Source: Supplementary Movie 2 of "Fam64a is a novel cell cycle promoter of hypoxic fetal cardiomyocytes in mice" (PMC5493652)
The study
The authors isolate heart muscle cells from the ventricles of fetal mice (C57BL/6 background), keeping solutions, workspace and incubator at 2-3% oxygen to mimic the womb. They compare these cells with cells exposed to ambient air (21% oxygen) and study what controls their proliferation.

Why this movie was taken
Proliferation of these cells is usually judged indirectly, from DNA synthesis or cell cycle markers, so the authors filmed living cells directly. It shows embryonic day 16 cells isolated and cultured at low oxygen, with no gene manipulation described for this recording. It is a single grey-scale phase contrast view; there is no fluorescent marker, so nothing in the frames labels cell type, nuclei or DNA. Imaging began 9-11 h after plating, at 10 min intervals. The printed number is time in minutes, from -150 to 590; zero is set to the first panel of a figure in the paper, so earlier frames are negative. Scale bar 30 µm.

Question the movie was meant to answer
How do individual fetal cardiomyocytes behave over time in low oxygen, in shape and in number, and do they divide?

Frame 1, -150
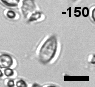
Fetal ventricular cardiomyocytes both contract and multiply: before birth the heart wall grows mainly by division of cells that already carry sarcomeres, a capacity that in mice largely fades soon after birth, when oxygen rises. To divide, such a cell must copy its DNA, loosen at least part of its contractile lattice, separate its chromosomes and complete cytokinesis, usually after rounding up. Cardiomyocytes that fail at the last step become binucleate, so DNA synthesis or cycle markers alone cannot prove that cell number rises. Following single living cells at womb-like oxygen can.

About half a day or less after plating, the central cell has attached and begun to elongate, but is not yet flattened. It is a spindle roughly 39 µm long and half as wide, with tapered ends gripping the substrate and a strong phase halo along its flanks, showing a body that is still thick. Its granular interior probably combines nucleus, mitochondria and myofibrils, though none can be identified here, and its cardiomyocyte identity rests on the isolation. It lies isolated, so any daughters should be easy to trace. Nearby, a flatter cell has spread further, while small, round, refractile bodies remain poorly attached, probably blood cells or cells damaged during isolation. Nothing yet indicates mitosis.

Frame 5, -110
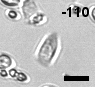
The central cell is still spreading: over 40 minutes it lengthens from about 39 to 43 µm, and both tips change from dark-rimmed and thick to grey and thin as they extend over the substrate. This is probably actin-driven protrusion at the two poles, with new integrin adhesions holding each advance. The middle stays thick, keeping its strong flank halo.

As the cell flattens, its interior becomes easier to read. A rounded outline with a darker spot inside now shows in its broader half, possibly the nucleus with a nucleolus. If so, the nuclear envelope is intact and the cell is in interphase, though whether it is in G1, S or G2 cannot be told without a DNA marker.

The small refractile bodies rearrange by a cell diameter or more between frames, and one travels roughly 60 µm past the anchored cell. They are weakly attached, either drifting or, for the traveller, perhaps a crawling blood cell. No cell has visibly divided.

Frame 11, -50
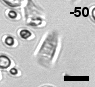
The central cell keeps flattening from its ends inward, now more slowly. It gains only about 2-3 µm in an hour, but its broader end has thinned into a grey skirt with a bright ridge where the thick body begins. This fits a lamella, probably actin-based, spreading ahead of the bulkier cytoplasm. The steep flanks show that tension still runs mainly along the long axis.

The rounded outline I took for a possible nucleus has given way to cross-bands, so that reading is weaker. At roughly 5 µm apart, the bands are too coarse to be single sarcomeres of about 2 µm; folds or redistributed organelles are likelier. Without rounding up, their appearance is not evidence of mitosis.

Two small refractile bodies swing together around a large round cell, then move off about 20 µm in the last 10 minutes, while a third stays beside it. That shared path favours drift of loosely adherent cells over independent crawling. None has visibly divided.

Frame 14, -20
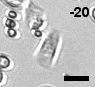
The central cell remains in interphase-like spread form and is finishing its flattening. It lengthens by at most 2-3 µm in 30 minutes, and its narrower tip becomes broader and greyer as it thins. The cross-bands break into scattered granules within 10 minutes, and the bright ridge behind the broad end fades, so the step from thick body to lamella is smoothing out. Bands that dissolve this quickly were probably surface folds or shifting organelles, not stable myofibrils. The straight flanks persist, and nothing suggests rounding for mitosis.

The small round bodies meet and part: one pairs with a neighbour, touches the central cell's flank, then moves to its tip while the partner goes the opposite way to join a stack. Such divergence weakens my earlier case for shared drift; local currents, transient sticking or crawling remain possible. The darker body in the stack was already partitioned at -50 and its halves never separate, so it is more likely adhering cells than a division. The central cell keeps its shape despite these contacts, consistent with firm adhesion.

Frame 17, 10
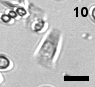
The central cell has stopped lengthening, staying near 47 µm, and now spreads sideways at its narrower end. That tip changes from a rounded point to a blunt, thin edge roughly 11 µm across, probably through actin-driven protrusion along a broader front. Both flanks stay straight, so tension still seems to run along the long axis.

A rounded outline about 15 µm across, bounded by a dark arc toward the narrow end and holding darker spots, emerges at 0 and is clearer by 10. It could be the nucleus with nucleoli, reviving my earlier suggestion. If so, the envelope remains intact and the cell is not yet in mitosis, though it may still be replicating DNA.

The neighbouring spread cell also loses part of its flank halo, consistent with thinning there. One small body crosses the central cell's tip and leaves within 20 minutes without visibly deforming it. The partitioned body compacts into one outline, so my adhering-cells reading is less secure; it might be a single lobed cell, but it has not divided.

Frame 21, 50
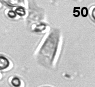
The central cell has reached a plateau: it holds its length near 47 µm and its straight flanks for 40 minutes, so protrusion and adhesion at its ends appear balanced by tension along its axis. Its interior keeps reorganising. The rounded outline loses its dark arc within 10-20 minutes and gives way to granules, then a bright curved boundary appears toward the broad end at 40 and persists at 50. The nucleus may have shifted or turned, or organelles and surface folds may be moving over it, so my nuclear reading remains unproven. Loss of the outline could also suggest envelope breakdown, but without rounding or condensed chromosomes I would not call this mitosis.

The refractile body between the central cell and its flatter neighbour lengthens abruptly from 40 to 50, through deformation or tumbling. In the stack, the partition shows again without separation, so its earlier compaction was probably a change of orientation or focus. One companion leaves the stack and another small body drifts or crawls in; neither change is a division.

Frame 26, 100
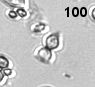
The central cell enters mitosis and cleaves in two. From 70 to 90 its thin ends draw in, shortening it from roughly 47 to 38 µm, and its straight flanks bow outward under a continuous dark rim. This fits mitotic rounding: adhesions loosening while cortical actomyosin tension and internal pressure rise. Rounding is incomplete, and a tapered tip and a broad foot still hold the substrate at opposite poles.

Within the next 10 minutes a deep furrow cuts across the middle, leaving two similar rounded halves about 15 µm across, and the whole lengthens slightly, to about 40 µm. An actomyosin ring probably drives the cut, with anaphase elongation and polar traction pushing the halves apart. The crosswise furrow implies a spindle along the long axis, though chromosomes are unresolved.

My suggestion at 10 of continuing DNA replication now looks unlikely; the cell was probably in G2. The dark junction may still bridge the halves, so abscission is unproven and regression into a binucleate cell remains possible.

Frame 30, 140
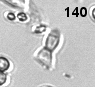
The two daughter cells respread while staying pressed together, the reverse of the rounding that preceded cleavage. From 100 to 130 the pair lengthens from about 40 to 48 µm, so within half an hour it spans the mother's full length again. The daughter at the narrow pole widens its tapered tip into a thin, blunt lamella, while its sister broadens into a wedge. As mitotic kinases switch off, integrin adhesions and actin protrusion probably recover, at the poles that had kept hold of the substrate. A small particle sticks to the wedge's edge at 140 and hides that margin.

By 110 the narrow neck has already widened, and it becomes a straight dark partition about 8 µm across. Widening alone could suggest furrow regression, but the partition persists, favouring two membranes flattening together, perhaps through cadherin adhesion. A midbody bridge could still be hidden within it, so abscission remains unproven. A faint rounded outline in the wedge-shaped daughter may be a re-forming nucleus.

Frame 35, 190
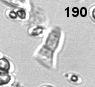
The two daughters are settling into interphase-like form, mostly by flattening over ground they already hold. The pair lengthens only from about 49 to 51 µm, and nearly all of that is the narrow-pole daughter's tip creeping out, now about 3 µm beyond the mother's former reach. Both bodies turn greyer and more granular as they thin, and the notches at the waist shallow. Their contact widens from about 8-9 to 11 µm, so adhesion is probably spreading along the shared membranes. The partition fades at 160-180 but never disappears, and is distinct again at 190. Some 90 minutes after furrowing, regression into one binucleate cell looks less likely, although a hidden midbody bridge cannot be excluded.

A dark spot persists in the narrow-pole daughter from 160, and another is clear in its sister by 190. These may be nucleoli re-forming in early G1, though organelles could look alike.

The particle leaves the wedge's edge by 160 without that edge retreating, so the spreading there was largely real. The flatter neighbour extends a thin, granular lamella toward the pair, while the partitioned body beside it turns without separating.

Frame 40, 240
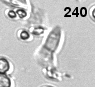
The two daughters stay joined but begin to differ. The wedge-shaped one is flattening into a thin sheet: its dark outer edge is already fading at 220, and by 240 most of the halo along one flank has weakened. This fits continued lamellar spreading. Its sister stays thicker, with strong flank halos, and its blunt tip narrows to a point, suggesting local retraction or tension there. The partition has sharpened into a straight dark line by 220 and stays so at 240, about 140 minutes after furrowing, further weakening the case for regression into one binucleate cell; abscission itself remains unseen.

The dark spot in the thicker daughter disappears by 230, when a bright band appears nearby, so my nucleolus reading there is less secure.

An irregular, shape-changing cell travels nearly 40 µm in 40 minutes on a fairly steady course and reaches the wedge's broad edge by 230. This looks like active crawling, perhaps by a macrophage or another non-myocyte. The flattening began before contact, so the visitor probably did not trigger it.

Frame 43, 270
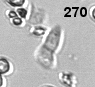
The two daughters hold their joined, spread form. The partition still crosses the full width of the pair about 170 minutes after furrowing, so furrow regression looks steadily less likely, although abscission remains unseen. The visitor stays against the wedge until 250, edges away by 260, then moves off mostly in the last 10 minutes. Its departure exposes a smooth, rounded broad margin with a faint dark rim. The wedge keeps its footprint after this contact, consistent with firm adhesion, but it looks less sheet-like than I described at 240. In the thicker sister, the bright band fades and dark spots show nearer the tip, so its interior is still reorganising and no nucleolus can be assigned.

At the edge of the view, a streaked, spread cell beside the flatter neighbour draws up into a large dark-rimmed rounded body between 260 and 270. A bright border separates it from the neighbour's lamella, which stays spread, so it is probably a separate cell. This could be mitotic rounding, contraction or detachment; most of it lies outside the view. The partitioned stack member turns much darker over the same frames, and a small round body joins the stack over about 16 µm, adding to the cluster by movement, not division.

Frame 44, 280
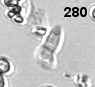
The two daughters remain joined, and the wedge-shaped one again shows a clear step between a thick body and a thin outer lamella. Its broad margin stays in place, while a bright ridge crosses the cell about 10 µm behind it, with a smooth grey skirt beyond. A similar ridge lay near this place from about 140 to 210, so this is probably the lasting shoulder of the thick cell body, standing out more or less as the cell's thickness shifts, and not a new retreat from the edge. The thicker sister shows a similar, weaker boundary behind its grey tip. The partition is unchanged 180 minutes after furrowing.

The visitor moves roughly another 15 µm away. As it goes, the small rod-like fragment it had covered at 270 reappears unmoved. That fragment has lain there since 50, so the visitor crawled over it, neither shedding it nor carrying it off.

Beside the flatter neighbour, the large rounded body now has an irregular outline, mainly because the darkened stack member has moved against it. Overlapping cells therefore explain the shape change without a division, though the view's edge hides too much to exclude one.

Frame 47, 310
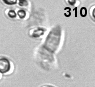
The wedge-shaped daughter is smoothing out its step between thick body and thin edge. The ridge that crossed it at 280 shrinks to one bright spot by 300-310, grey granular texture appears in the skirt beyond, and the halo on its outer flank weakens. Cytoplasm and organelles are probably flowing out into the lamella. The outer margin barely moves, so this is flattening within an existing footprint. Faint streaks parallel to the partition are too coarse to call myofibrils.

Its sister stays thicker, with strong flank halos. The partition remains a sharp line 210 minutes after furrowing, further favouring two cells, though abscission is still unseen.

The visitor crawls out of view, while the rod-like fragment stays where it was, so it is stuck to the substrate and a useful fixed mark. The dark stack member slips along the large rounded body and largely out of view, and that body keeps its dark rim with no furrow visible. Two refractile bodies, already distinct at 280, swing side by side as the stack loosens, which is rearrangement and not division.

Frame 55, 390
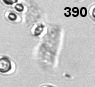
The thicker daughter now flattens, catching up with its sister. It keeps its pointed tip and steep flanks until 360, then thins within about 30 minutes: the halo on the flank facing the neighbour largely disappears, the tip broadens to a blunt edge over 10 µm wide, and its interior becomes grey and granular. This sideways spread is probably actin-driven protrusion with new adhesions, perhaps after cortical tension fell. The opposite flank stays bright and the waist notch there straightens, so the pair now shares one taut edge.

The partition is sharp until 360, then blurs but remains traceable at 390, about 290 minutes after furrowing. Thinning of both cells, or a contact tilting as they overlap, would lower its contrast; late regression cannot be excluded, but the line has not vanished.

The wedge's thick body becomes more distinct again around 320-350 before turning granular, so the smoothing I described at 310 was not steady. The refractile bodies shift or turn without dividing.

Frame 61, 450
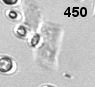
The two daughters continue flattening as separate neighbours. The partition that blurred at 390 is a clearer line again from 400 to 440, so that blur was not furrow regression. It fades again at 450, some 350 minutes after furrowing, leaving darker patches near its ends. Given the earlier recovery, thinning or overlap of the cells at their contact is likelier than fusion, though one frame cannot settle it.

The shared taut flank keeps its line, but its halo has dropped by 400 along the thicker daughter and narrows further by 450, and the wedge's bright internal ridge disperses into a smooth grey lamella. Both fit falling cell height, probably as actin-supported edges spread, so the daughter that was thicker is now flat as well. Its side facing the flatter neighbour shows a bright boundary at 440-450, marking two cells close together but still distinct.

The refractile body slides about 10 µm along that side to the daughters' waist. At 420 an irregular body with a grey fringe appears beside the neighbour, as a small stack member disappears; relocation and partial spreading are possible, but no division is seen.

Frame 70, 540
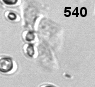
The two daughters now move independently, shifting from end to end toward side by side. Their partition returns as a dark line by 480-490, so the fade at 450 was not fusion. From 490 to 540 this contact tilts from crosswise toward the long axis and lengthens from about 15 to 20 µm, while its line grows faint, as expected where two thin edges meet or overlap. The shared taut flank breaks at the waist and its strong halo along the sister is gone by 490: the wedge narrows into an oblique, straight-edged form, while its sister sends a thin, faintly haloed sheet down beside it. Unequal lamellar protrusion and adhesion turnover probably drive this, while cell-cell adhesion keeps them touching. Separate edges more than seven hours after furrowing make regression into one binucleate cell very unlikely, although a thin midbody bridge could remain hidden.

The bright border between the sister and the flatter neighbour lengthens into a crescent with a dark rim from about 500, suggesting a margin there is thickening or pulling back.

The two refractile bodies slide and turn along the cells' sides without dividing.

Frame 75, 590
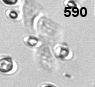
The two daughters hold their side-slipped arrangement as flat, separate neighbours, so the move toward side by side has largely paused. Their oblique border stays traceable about 490 minutes after furrowing, though its upper part is now faint. Both daughters remain spread, with no sign of re-fusion or a second round-up. In the sister, the dark spot lasts until 560, then gives way to oblique streaks; shifting organelles or cytoskeletal bundles could produce these, but myofibrils cannot be identified.

The refractile bodies crowd together at 580. By 590 one remains at the waist and a similar body lies on the far side of the daughters, nearly 40 µm away. It probably passed over them, although a new arrival is possible, as another body enters at the view's edge. The daughters stay attached throughout.

One cell thus became two persistent bodies at low oxygen, strong evidence for division with cytokinesis, although abscission and myocyte identity remain unconfirmed. A single division without an ambient-air comparison cannot show that low oxygen caused it.

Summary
Fetal cardiomyocytes enlarge the heart before birth partly by dividing. This requires them to loosen adhesion and contractile structure, split, and then restore both. From -150 to about 10, the central cell flattened and lengthened from roughly 39 to 47 µm, probably by actin-driven protrusion with new adhesions at its ends, then held that length until about 60. From 70 to 90 it shortened to about 38 µm and bowed outward, consistent with mitotic rounding, though both poles stayed attached. At 100 a furrow crossed its middle, leaving two similar halves.

The daughters respread from 110, pressed along a shared partition, and by 130 the pair spanned the mother's full length again. The wedge-shaped one flattened first, from about 220, and its sister mainly from 360 to 400. The partition faded at times but returned. From 490 to 540 the daughters slipped from end to end toward side by side, and both remained spread at 590. Chromosomes, sarcomeres and beating could not be read, so the molecular steps are inferred from other animal cells.

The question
The movie answers partly. It clearly shows one cell at low oxygen spreading (-150 to 10), rounding (70-90), cleaving (100) and becoming two bodies that respread (110-190) and later shift relative to each other (490-540). Their persistence for 490 minutes after furrowing is strong evidence of completed division and makes regression into one binucleate cell very unlikely, although a thin midbody bridge could remain hidden. Cell number therefore rose by one in this lineage; other changes in number fit movement. Myocyte identity rests on the isolation. One division gives no rate, and without an ambient-air comparison the movie cannot show that low oxygen promoted it.

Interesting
First, the cell rounded only partly and kept both poles attached, then cleaved across its long axis (70-100). Retained adhesions may orient the spindle, as adhesion geometry does in HeLa cells [PMC4910015], and guide respreading. I am confident of the shape, but not of the cause. Live imaging of chromosomes, tubulin and paxillin on micropatterns, with integrin inhibition, would test it.

Second, the daughters flattened more than two hours apart (220 versus 360-400). This could reflect unequal inheritance of adhesions or contractile material, or contact with the neighbour beside the later one. The delay is clear, the cause a guess. Tracking many isolated pairs with sarcomere and adhesion reporters would separate these.

Third, the daughters stayed in contact for hours, even while slipping past each other (490-540). Cadherin junctions forming at the division plane could help link new myocytes in tissue, but a residual midbody bridge is possible. I am moderately sure of adhesion. N-cadherin and midbody markers, N-cadherin blockade and dye-transfer tests would distinguish them.

